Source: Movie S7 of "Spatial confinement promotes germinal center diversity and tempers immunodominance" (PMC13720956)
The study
The authors compare GC B cells in immunized mice with normal or impaired signalling through the Gα13–Arhgef1 pathway, previously linked to GC B cell positioning, using live imaging, multicolor lineage labelling and B cell receptor sequencing.

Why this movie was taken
It is one of the control recordings (Arhgef1+/-) for comparison with Arhgef1-/- nodes. An explanted, perfused popliteal lymph node was imaged by multiphoton microscopy. Tamoxifen-activated Aicda-CreERT2 switches on Confetti reporters in GC B cells: RFP red, YFP green, GFP cyan, CFP blue. Second harmonic signal is also blue. Macrophages are autofluorescent in several channels. White dashed outlines mark the initial GC regions. Gray spheres with trailing gray lines (past 350 s) mark tracked RFP+ or YFP+ cells outside or near GC borders; static or low-displacement cells were filtered out of tracking. Single panel, 60 µm stack, every 35 s for about 117 min; clock in min:sec at bottom right. Scale bar 50 µm.

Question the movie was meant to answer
How do labelled cells outside or near the GC borders move over about two hours, and where do they go relative to the GCs?

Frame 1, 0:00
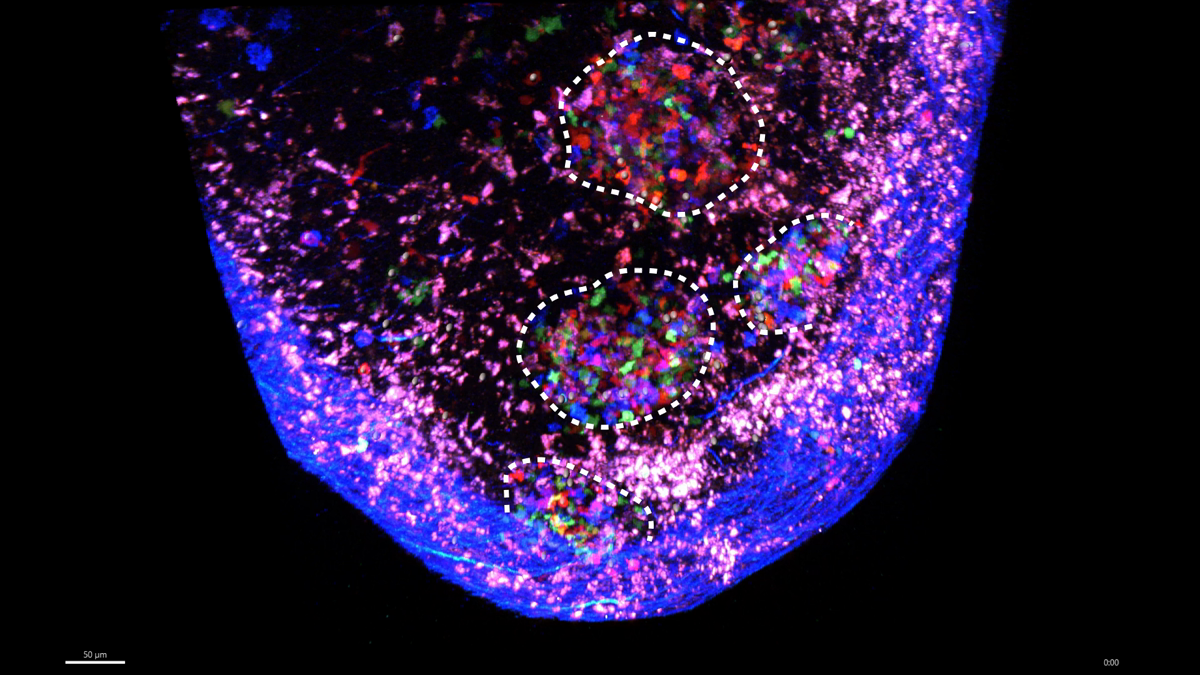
Germinal centers (GCs) are sites in the lymph node where activated B cells proliferate, mutate their receptors and compete for antigen and T cell help. From other work, S1PR2 on GC B cells signals through Gα13 and Arhgef1 to activate RhoA, which restrains migration and helps hold the cells in a cluster. This Arhgef1+/- node should retain enough of that signalling to serve as the control, showing how often labelled cells wander outside a GC and whether they return, leave or enter another.

At the start, four GCs are compact and separate, with Confetti-labelled cells packed inside the outlines and far sparser between them. Each GC mixes several reporters, so none is dominated by one labelled lineage, although the GC deepest from the tip of the node appears richer in RFP+ cells. One reporter can still cover many unrelated clones. The two smaller GCs lie against the rim, where second harmonic signal shows the collagen capsule and a dense band of multichannel autofluorescence is probably macrophages of the sinuses.

Some cells already lie outside the borders, and spheres mark tracked ones near the GC edges and in the macrophage-rich zone. A single frame cannot say whether they are leaving, arriving or simply patrolling; some may be plasma cells or memory B cells descended from labelled GC cells.

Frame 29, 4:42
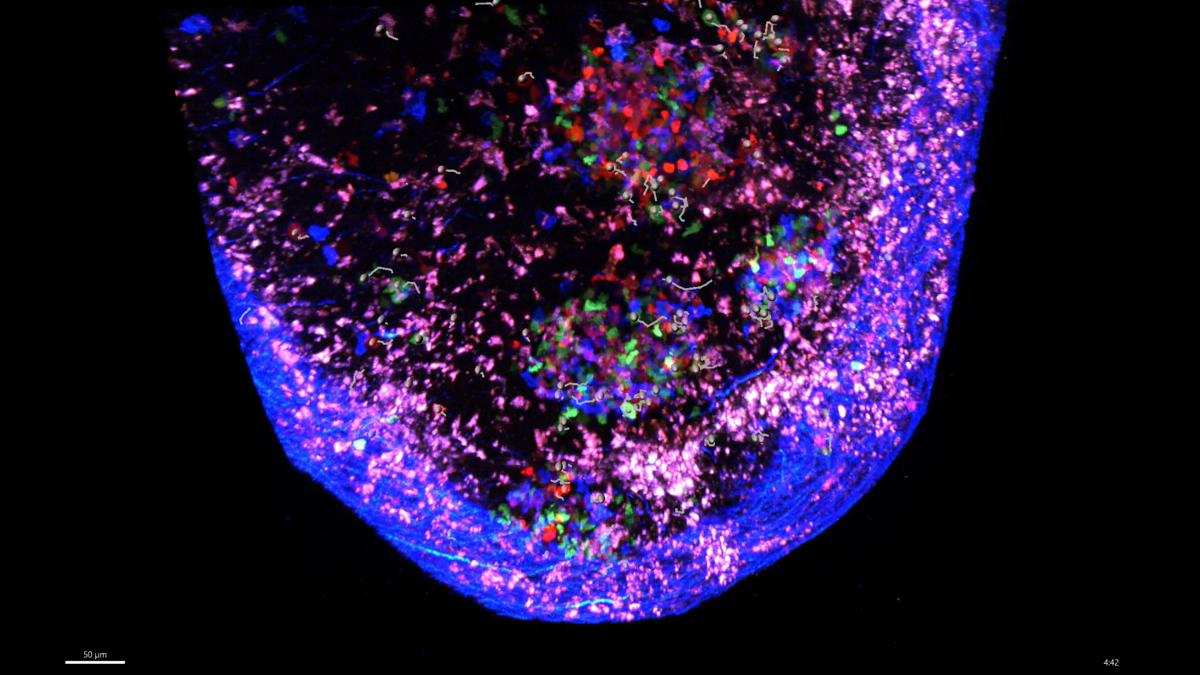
Labelled cells are migrating actively within minutes, yet the four GCs stay compact and separate. Inside them, individual RFP+ and YFP+ cells have changed shape and neighbours, while the capsule and the main macrophage patches hold their places, so this is cell migration and not tissue drift. GC B cells in this control therefore seem confined as a population without being immobilized, as expected if Gα13–Arhgef1 signalling limits where they go.

Most tracked cells have made short, bent paths along the GC margins, which suggests local searching more than directed exit. One clear exception lies between the middle GC and the small rim GC beside it: this cell travels fairly straight toward the middle GC, covering roughly 35 µm in under 5 min (about 7–8 µm/min). It could be a cell transferring between GCs or one returning, but its origin was not seen. Tracks overlying a GC may also belong to cells above or below it, because the stack is projected.

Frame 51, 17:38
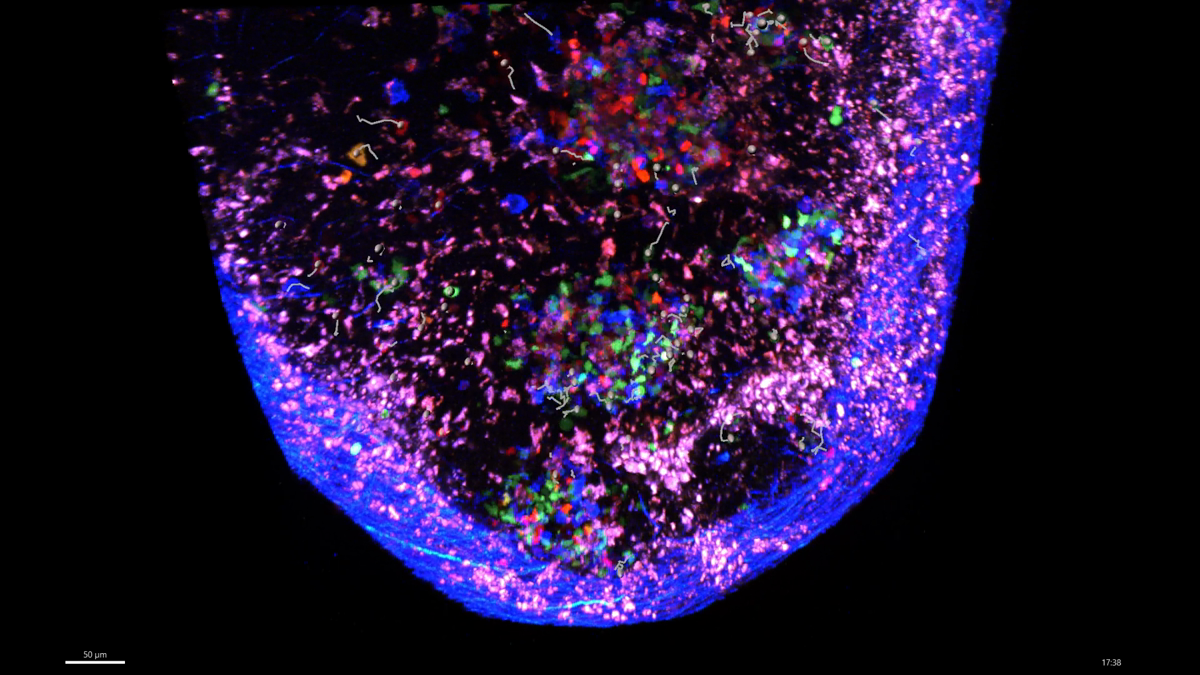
Labelled cells outside the GCs now show two kinds of behaviour: winding, short-range movement at the borders and occasional straighter runs between them. Tracks stay concentrated along the middle GC's capsule-facing and lateral edges, where cells repeatedly turn without a shared outward direction. This strengthens the reading of border patrol over steady exit, and all four GCs remain compact and separate.

One tracked YFP+ cell crosses most of the gap from near the margin of the RFP-rich GC toward the middle GC, covering about 30 µm in 5 min, but has not entered it. It is a candidate for transfer between GCs, though it was not seen leaving the first. The cell noted earlier on a similar course slowed near the middle GC's border and was not clearly seen entering.

Others move through the macrophage-rich tissue near the capsule and across the sparsely labelled interior; these may include plasma or memory cells. Some collagen has left the imaged volume, suggesting depth drift, so cells appearing or vanishing need not have migrated.

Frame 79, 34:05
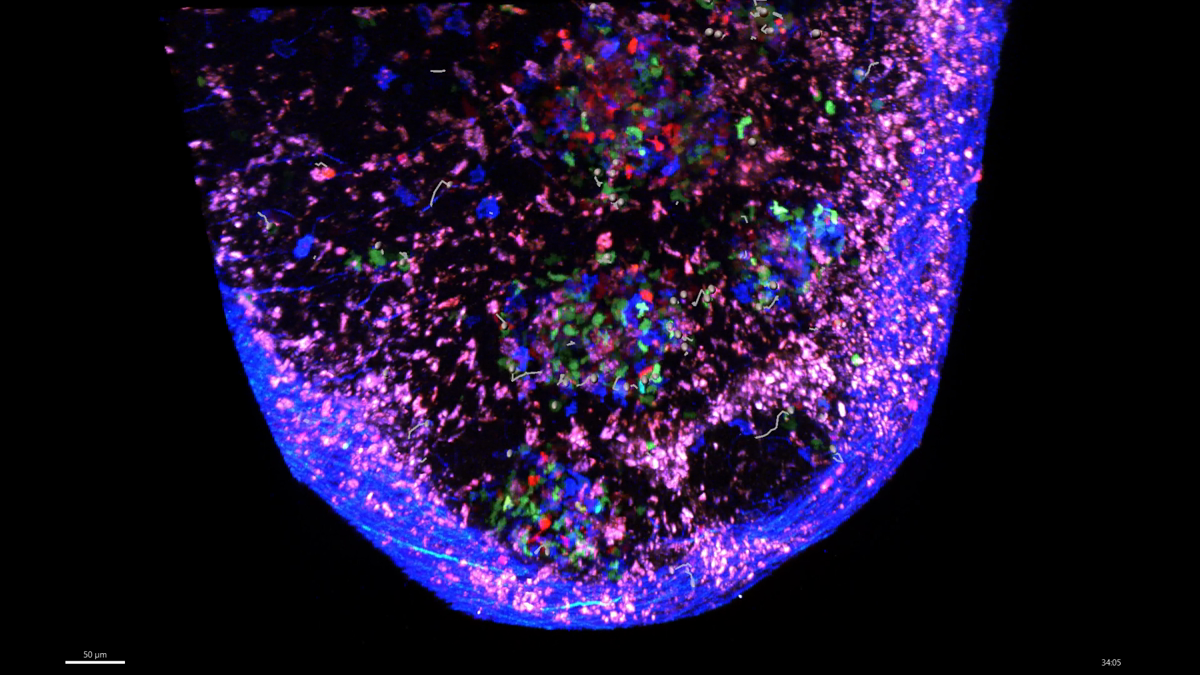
The control node shows that a labelled cell can wander well away from a GC and turn back. The YFP+ candidate for transfer noted earlier reversed in the gap, roughly 15 µm short of the middle GC's outlined border, then migrated about 60 µm in 7–8 min (about 8 µm/min) to the RFP-rich GC. Its track ends among labelled cells just inside that GC's initial outline, so it probably re-entered, although projection could place it above or below. This now looks like an excursion instead of a transfer, though its original exit was not seen. If it is a GC B cell, S1PR2–Gα13–Arhgef1 signalling may have opposed its outward movement, but a random turn or attraction by follicular chemokine would look the same.

Tracked cells still wind along the capsule-facing and lateral edges of the middle GC; one crawls along the edge instead of away from it. Another track reaches the near border of the small rim GC without clear entry. Far from any GC, a tracked cell runs almost straight through the interior for nearly 60 µm in about 8 min, and another follows the inner side of the macrophage-rich band; either could be a plasma or memory cell. All four GCs remain compact and separate.

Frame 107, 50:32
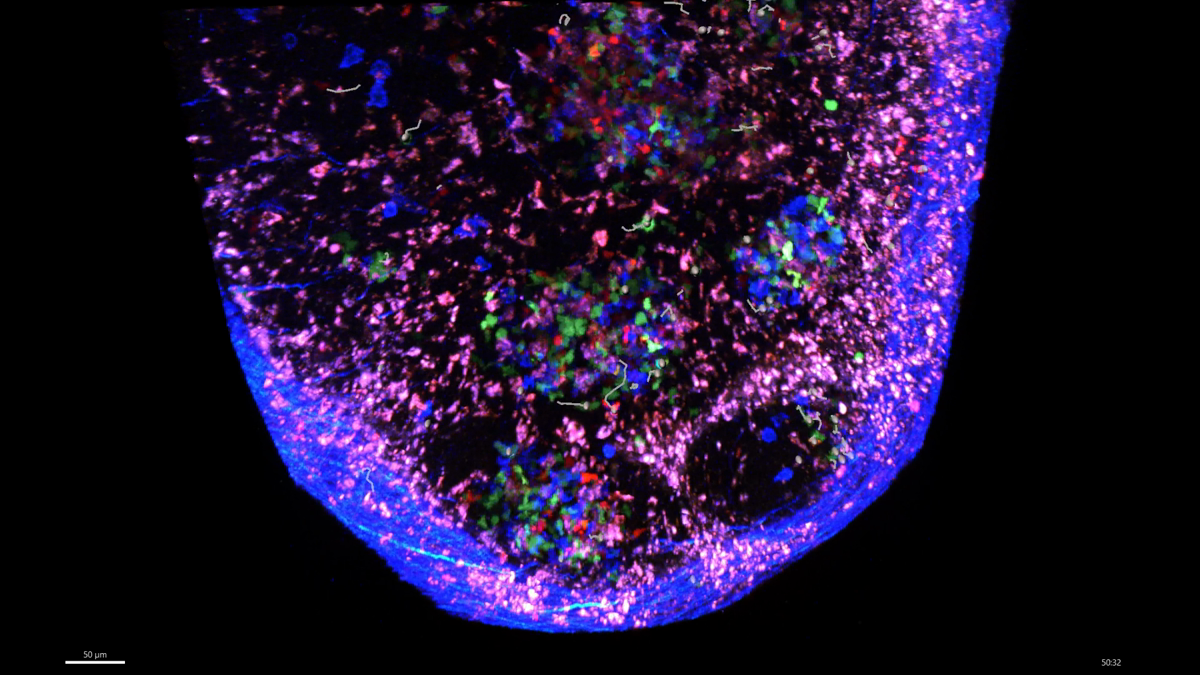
The clearest outward movement so far comes from an RFP+ cell at the middle GC's capsule-facing edge. Late in this interval it migrates roughly 40 µm along a bent path (about 7 µm/min) and ends just outside the labelled cluster. Confinement in this Arhgef1+/- node therefore appears leaky at the single-cell level, although projection could hide a cell that started above or below the GC. Whether it returns will separate exit from another excursion.

A second candidate for transfer crosses the gap in the opposite direction from the earlier one. A YFP+ cell leaves the deep margin of the middle GC, passes a macrophage, and migrates nearly 50 µm over about 14 min toward the RFP-rich GC, ending about 10 µm short of that GC's initial outline. It was already just outside the middle GC when it set off, so its exit was not seen. Another tracked cell seems to cross from the middle GC's side to the small rim GC's border, without clear entry, and one crawls parallel to the middle GC's capsule-facing edge. Others meander in the macrophage-ringed pocket near the capsule, probably a follicle without an imaged GC.

All four GCs remain compact and separate. Shifts in their reporter mix over 16 min are too fast for clonal expansion and more likely reflect internal migration and depth drift.

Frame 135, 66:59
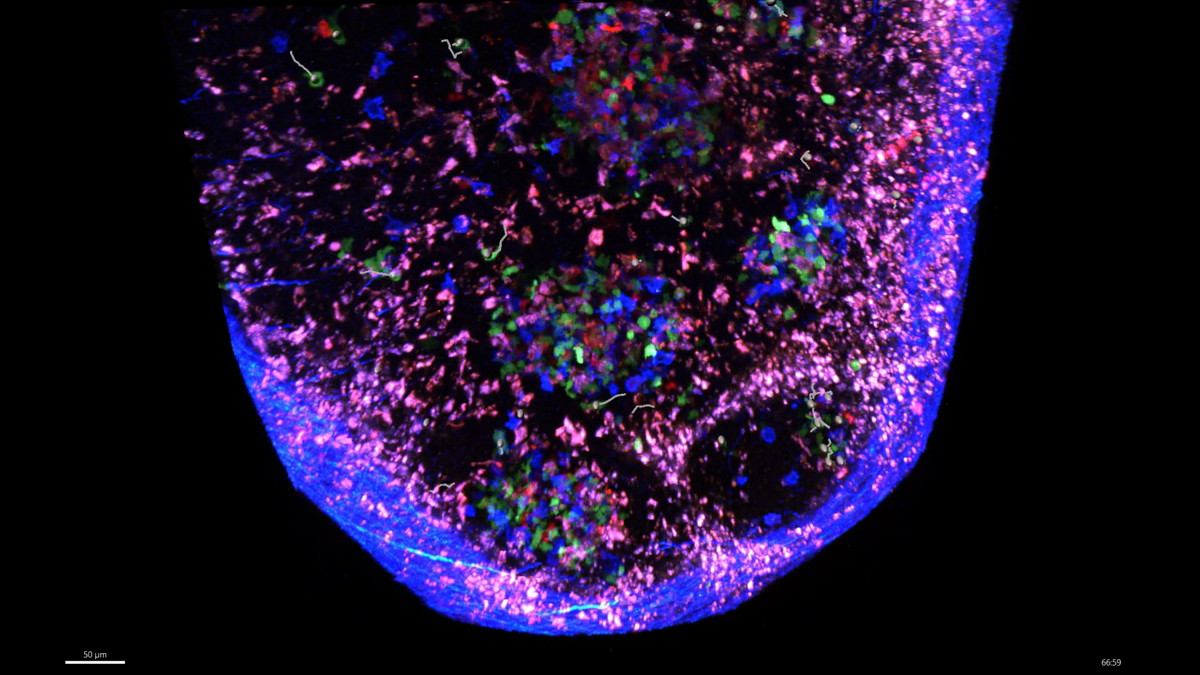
Leaving the middle GC's edge does not commit a cell to a visible journey elsewhere. The RFP+ cell that moved outward goes a little further toward the macrophage patches, where its track ends. About 3 min later an RFP+ cell appears some 25 µm away and migrates roughly 40 µm alongside the same border; it may be the same cell doubling back, but the break leaves identity open. No re-entry is visible. A YFP+ cell also crawls along that edge.

The YFP+ cell crossing from the middle GC toward the RFP-rich GC slows beside a macrophage, and its track ends close to the initial outline without visible entry, so this transfer also stays unproven. Approach occurs as well: one cell migrates from the gap about 35 µm onto the middle GC's margin, and a YFP+ cell covers about 35 µm on the deeper side toward it. A cell at the small rim GC slows beside its border without clear entry.

Far from any GC, a YFP+ cell runs nearly straight for about 60 µm in about 10 min while an RFP+ cell passes it the opposite way, ruling out shared flow. In other work, plasmablasts make similarly persistent runs. In the macrophage-ringed pocket, cells keep tangled, local paths. All four GCs remain compact and separate.

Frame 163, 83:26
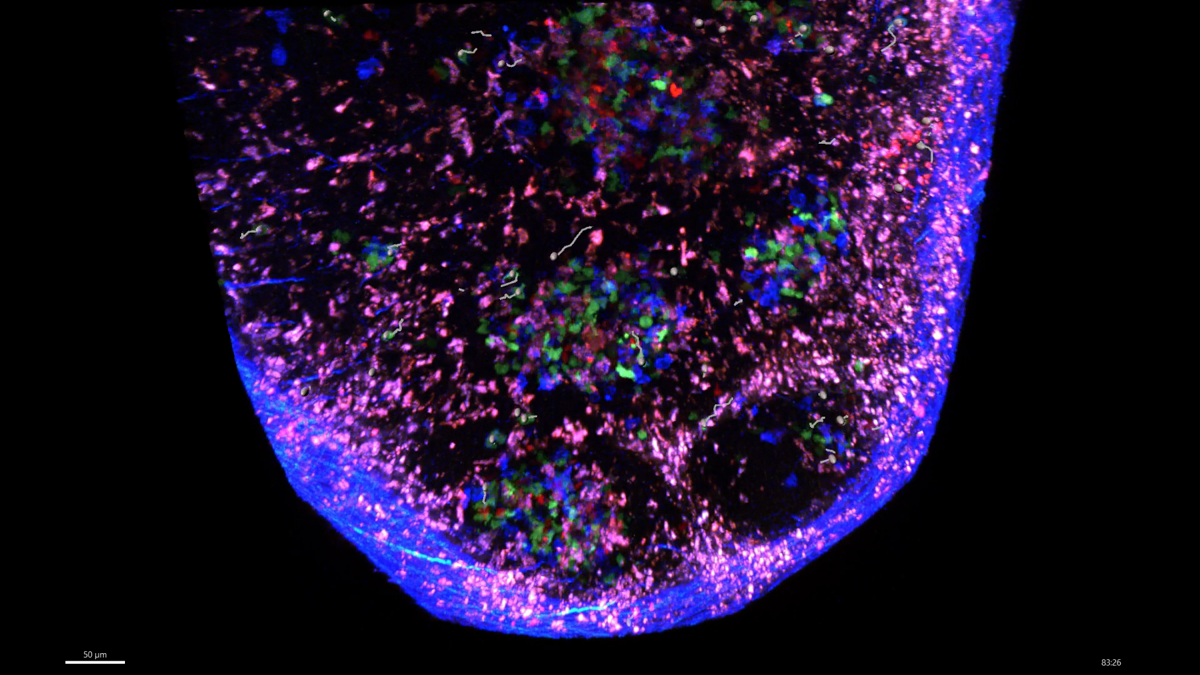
The control node now gives its strongest candidate for movement between GCs. From about 69 min, a tracked RFP+ cell starts at the margin of the RFP-rich GC, inside that GC's initial outline in projection, crosses out into the gap and migrates about 80 µm in 15 min toward the middle GC, covering about 40 µm over its last several minutes. It ends roughly 20 µm from the nearest labelled cells of the middle GC's deep margin, so it has not entered and another excursion remains possible.

Such excursions occur alongside it. A YFP+ cell at the RFP-rich GC's border moves about 40 µm into the gap, then loops back to that border. Approach does not guarantee admission either: the YFP+ cell that neared the middle GC earlier veered past it toward a loose outlying group of YFP+ cells, and another cell crawls beside the small rim GC, then stalls at its border. Along the capsule-facing edge, a YFP+ cell probably skirts the middle GC for tens of micrometres before slowing in the gap toward the tip GC. One track crosses the middle GC's deep border inward, perhaps a re-entry, though projection makes this uncertain.

In the macrophage-ringed pocket, a cell turns at the inner edge and follows it, so this boundary may guide migration. All four GCs remain compact and separate, with movement at their margins still two-way.

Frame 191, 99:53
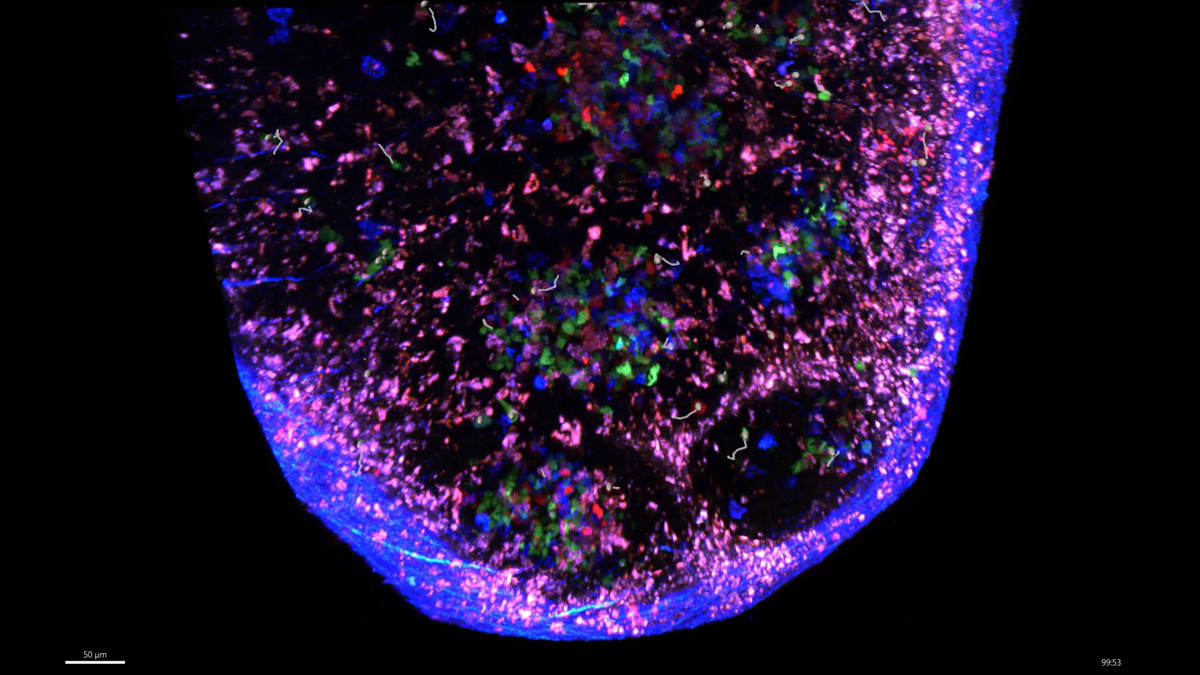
Border traffic in the control node remains exploratory, and the strongest candidate for transfer is unresolved: its track ends in the gap at the start of this interval, about 20 µm short of the middle GC's deep margin. It may have stalled or left the imaged depth, so movement between GCs is still unproven.

The gap between the middle and small rim GCs carries cells both ways. One tracked cell crosses about 40 µm in 13 min to the small rim GC's border, where its track ends without visible entry, while a YFP+ cell works around a macrophage and migrates about 40 µm to the middle GC's deep edge. Another cell crawls along that margin. An RFP+ cell beside the capsule-facing edge first wanders toward the tip GC, then turns and migrates about 20 µm toward the macrophage band; if it is one of the RFP+ cells seen there earlier, its excursion continues.

The cell following the pocket's boundary probably leaves it, as a YFP+ cell now winds through the pocket's sparse interior. If this is follicle, such cells may be following CXCL13, a follicular chemokine. The boundary therefore seems to guide movement without strictly trapping cells against it.

All four GCs remain separate, although the small rim GC is becoming patchier, which depth drift could also produce.

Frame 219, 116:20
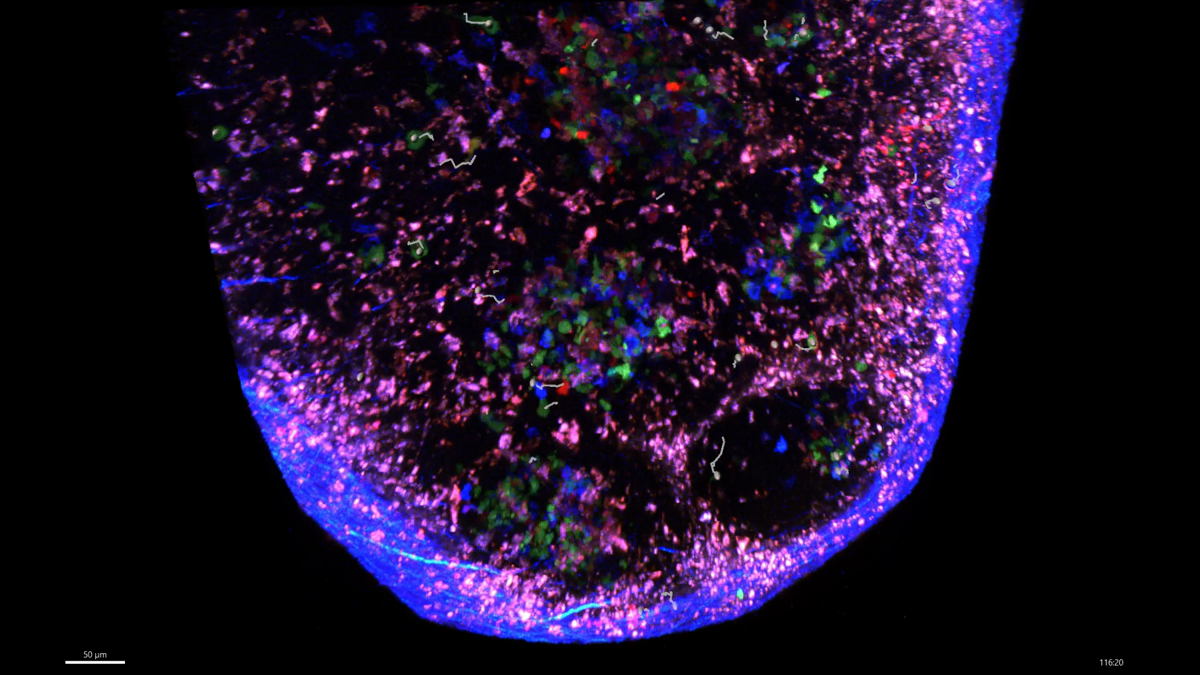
The control node ends its two hours with leaky but stable GCs: labelled cells still explore the margins in both directions, and none makes an unambiguous passage from one GC into another. The cell on the middle GC's deep margin appears to retrace its path along that edge before its track ends, so its fate stays open. Along the capsule-facing edge, tracks again run parallel to the border, one YFP+ cell for about 40 µm. Between the RFP-rich and small rim GCs, one cell migrates about 45 µm toward the macrophage band and joins neither, while another moves about 30 µm the opposite way along the RFP-rich GC's margin.

A cell at the tip GC's margin migrates about 20 µm toward the gap before its track ends. A YFP+ cell leaves the vicinity of the small rim GC and slows near the macrophage band. In the pocket, the winding YFP+ cell straightens for nearly 40 µm toward the capsule, so it is not held at one boundary.

All four GCs stay separate. Three remain compact, while the small rim GC is looser and more drawn out, from dispersal or from depth drift. Overall persistence fits retained Gα13–Arhgef1 confinement, but showing that the pathway causes it requires the Arhgef1-/- comparison.

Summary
GC B cells stay clustered while crawling continuously. From other work, S1PR2 signals through Gα13 and Arhgef1 to restrain their migration, and this Arhgef1+/- node should retain much of that restraint. At 0:00, four multi-reporter GCs are separate. By 4:42 individual cells have rearranged, but the clusters persist. Around 17:38, tracked cells wind along the middle GC's margins, and one YFP+ cell crosses into the gap between GCs. By 34:05 it has turned back, ending just inside the RFP-rich GC's initial outline. By 50:32, another YFP+ cell has crossed the gap the other way, from beside the middle GC to close to the RFP-rich GC, and an RFP+ cell has moved about 40 µm outward from the middle GC; neither is seen to enter a GC before its track ends. By 83:26, an RFP+ cell has left the RFP-rich GC's margin and migrated about 80 µm, stopping some 20 µm short of the middle GC. At 116:20 the four groups remain recognizable and separate. Three stay compact, but the small rim GC looks looser and more drawn out. Collagen loss, which continues throughout, the unmasking of a macrophage-ringed pocket by 17:38 and the fading of RFP+ cells from the RFP-rich GC indicate depth drift, so some changes in cell content are probably not migration.

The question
The movie answers this partly. Labelled cells outside or near GC borders move individually, mostly along short, winding paths (17:38) with occasional runs of about 7–8 µm/min (34:05, 50:32, 83:26). They skirt margins, leave them, approach them and turn back (34:05, 83:26), without a shared outward direction. Some also travel through interior or macrophage-rich tissue far from GCs. No cell visibly completes a passage from one GC into another; 83:26 shows the best candidate, with incomplete crossings also at 50:32 and 99:53. Fates remain uncertain because tracks retain only 350 s, the stack is projected, and static or low-displacement cells were filtered out of tracking. The movie cannot attribute confinement to Arhgef1 without the knockout comparison.

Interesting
1. Small YFP+/CFP+ groups persist outside the outlined GCs, in the pocket and deeper interior (50:32–116:20). They could be tiny GCs, the edge of a deeper GC, or memory or plasma cell niches. I am confident the groups persist, but not what they are. Deeper imaging with GL7, Bcl6, CD138 and follicular dendritic cell staining, plus receptor sequencing, would distinguish these.

2. The small rim GC ends with YFP+ cells mostly at its capsule-facing end and CFP+ cells at the other (116:20). This could reflect loosening, local clonal patches or drift into another plane. Confidence is low. Drift-corrected 3D tracking and sequencing of each patch would test it.

3. RFP+ signal becomes conspicuous in the macrophage band near the capsule beside the RFP-rich GC (66:59–116:20), but not at 17:38. It might mark plasma or memory cells gathering near sinuses. However, it rises steadily as the collagen signal in the same place falls several-fold, so drift into a deeper plane is a strong alternative, and autofluorescence another. Confidence is low. Spectral unmixing, CD138 and LYVE1 staining, and 3D tracking would help.

